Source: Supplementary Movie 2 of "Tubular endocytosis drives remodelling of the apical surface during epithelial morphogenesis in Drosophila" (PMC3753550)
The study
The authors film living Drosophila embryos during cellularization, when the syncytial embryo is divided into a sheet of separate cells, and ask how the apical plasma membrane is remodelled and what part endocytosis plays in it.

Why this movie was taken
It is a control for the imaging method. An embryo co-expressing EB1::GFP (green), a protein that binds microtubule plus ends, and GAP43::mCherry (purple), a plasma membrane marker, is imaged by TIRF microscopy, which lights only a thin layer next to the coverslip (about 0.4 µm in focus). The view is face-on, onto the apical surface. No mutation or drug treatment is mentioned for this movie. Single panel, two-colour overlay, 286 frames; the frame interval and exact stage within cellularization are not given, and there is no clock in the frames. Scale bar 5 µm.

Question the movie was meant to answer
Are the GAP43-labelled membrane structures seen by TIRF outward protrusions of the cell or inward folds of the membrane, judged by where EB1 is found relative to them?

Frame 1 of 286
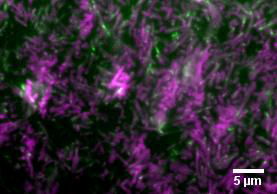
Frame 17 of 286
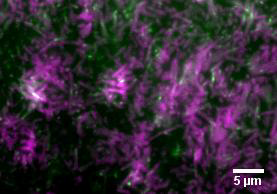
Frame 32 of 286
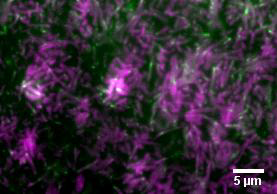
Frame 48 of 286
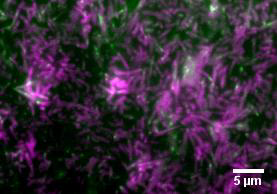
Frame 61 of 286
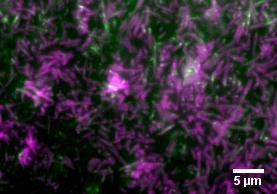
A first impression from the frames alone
EB1 fills or tracks whole apical rods instead of marking only comet-like tips. Seen: isolated rods carry EB1 along much of their length and EB1 drops beside them. The earlier notes measured EB1 peaking on about 96% of rod sections, against 51% with time-mismatched channels. Known: EB1 marks growing plus ends as short comets plus a soluble pool, and microvilli are classically actin-based. Inference: the rods are cytoplasm-filled protrusions, holding either soluble EB1 or, less expectedly, microtubules. A uniform line fits soluble EB1 better than a comet, so the control may report cytoplasm more than plus ends.

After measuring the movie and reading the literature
Microtubule-tip protein lies along and travels among surface protrusions
In one fly embryo most finger-like surface protrusions carry the microtubule-tip protein EB1 in a patchy way along much of their length, while bright EB1 spots also travel across the surface, and image compression and probable colour leakage exaggerate how closely EB1 matches the membrane.

The authors filmed EB1 and membrane together to show that rods at the embryo surface are outward protrusions. The first reader proposed that EB1 fills whole rods instead of marking comet-like tips. The first half holds in weakened form; the second does not. The tests that would settle the cause (single-label embryos, cytosolic GFP, a microtubule marker, drug treatment, electron microscopy of rods) cannot be run on this file.

The file makes the two colours look alike. It is JPEG at quality 75 with half-resolution colour, so sharp detail in one channel appears in the other. With EB1 blurred flat and re-encoded, EB1 still 'peaked' on 69% of rod sections; the movie gives 86%. Contrast says more: 20 grey levels on 2,078 rod detections in one embryo, against 5 from compression.

The line is not even. EB1 covers 58% of rod length at half maximum, against 82% for a simulated even fill, and its ratio to membrane varies about fivefold. The rod at frames 106-123 shows EB1 along it with brighter patches. After allowing for compression and the upper leak estimate, between 5% and 25% of rods without a nearby comet are not shown to hold EB1.

Moving spots are present: 739 of 3,959 tracks are directed, against 13 of 291 in shuffled frames and 192 of 3,488 in purple, at about 0.2 um per frame. Whether they run inside rods is weaker. Where a ridge existed five frames earlier, 70% of comet points moved along it, against 54% at distant times. But only 31% of 735 tracks had a rod along most of their path beforehand and 34% had almost none, the association is similar after passage, and the excess of comets near rods is modest, 37% against 29%. Many may run in the cortex below.

The purple channel also brightens as a comet passes, more than compression predicts. GFP leakage or a membrane finger moving with the comet would do this; I could not tell which, and some whitish 'rods' may be comets.

The best reading is ordinary: cytoplasm-filled protrusions with dim, probably soluble EB1, among growing microtubule ends. The 1,304 rods without a tracked comet still average 18.5 against 4.9 from compression. EB1 on the microtubule lattice is not excluded.

The paper already says EB1 traffics inside the protrusions and titles the movie accordingly; Fig. 1 and Supplementary Fig. S2 show membrane only. No other movie contains EB1. What is added is mainly a warning about measuring co-localisation from this file.

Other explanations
1. JPEG colour compression alone. Gives 68.7% of sections peaked without any EB1 structure, but only 5.3 of 20.3 contrast. As a full explanation about 5%; as a contributor certain.

2. Crosstalk. GFP into purple: suggested by the symmetric purple pulse beyond codec, but the box estimate is too scattered to fix it (376 tracks, median 0.59, 5th-95th percentile -0.73 to 2.14), and a membrane finger moving with the comet is not excluded. mCherry into green: low envelope of 4-px blocks rises 0.08 (1st percentile) to 0.15 (5th) per purple unit (blocks, unaffected by the axis error), below the median rod ratio 0.52. As main cause about 18%; as contributor likely.

3. Uniform soluble EB1 only, no comets. Against: directed tracks 739/3,959 vs 13/291 shuffled; patchiness. For: fill plus independent texture reproduces the peaked scores, though that texture was taken from the EB1 channel itself. About 5%.

4. EB1 along the microtubule lattice in many rods (UAS-driven EB1). Not separable here from soluble EB1. About 12%.

5. Inward folds. EB1 is lower beside rods than on them; the EM in Supplementary Fig. S2b (another embryo) shows villous protrusions. Under 5%.

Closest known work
Nearest, opened: PMC3753550 (source). Same movie; states EB1 traffics inside protrusions. Left as new: the codec and crosstalk caution, and the measured patchy EB1 along rods; no new biology is established.
PMC12839969 (opened, passages): apical villous protrusions of the syncytial fly embryo as F-actin-rich and restrained via Dia; passages returned report no EB1 or microtubules inside.
PMC4958304 (opened, passages): Shot/Patronin polarise microtubules that support microvillus formation by transport in fly epithelia; passages seen do not place microtubules inside microvilli.
PMC10897427 (abstract opening only): microtubule-based protrusion network, fly wing.
PMC5893312 (abstract opening only): EB1 and a microtubule core in protrusions of migrating cancer cells.

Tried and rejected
- Percent of sections with an EB1 peak as evidence: flat EB1 scores 69% after JPEG q75.
- JPEG q10-q30 controls: superseded once q75 was found.
- First ridge analyses (angles in 29, 31): axis wrong, exposed by a synthetic line, redone.
- Crosstalk coefficient from integrated transients: too scattered.
- Along-rod autocorrelation: EB1 and GAP43 decay similarly (lag 1: 0.62 and 0.58; lag 8: 0.20 and 0.30), which does not separate filling from comets.
- 'EB1 >5 over 89% of length': threshold only at the codec floor, so not used as proof of whole-rod filling.

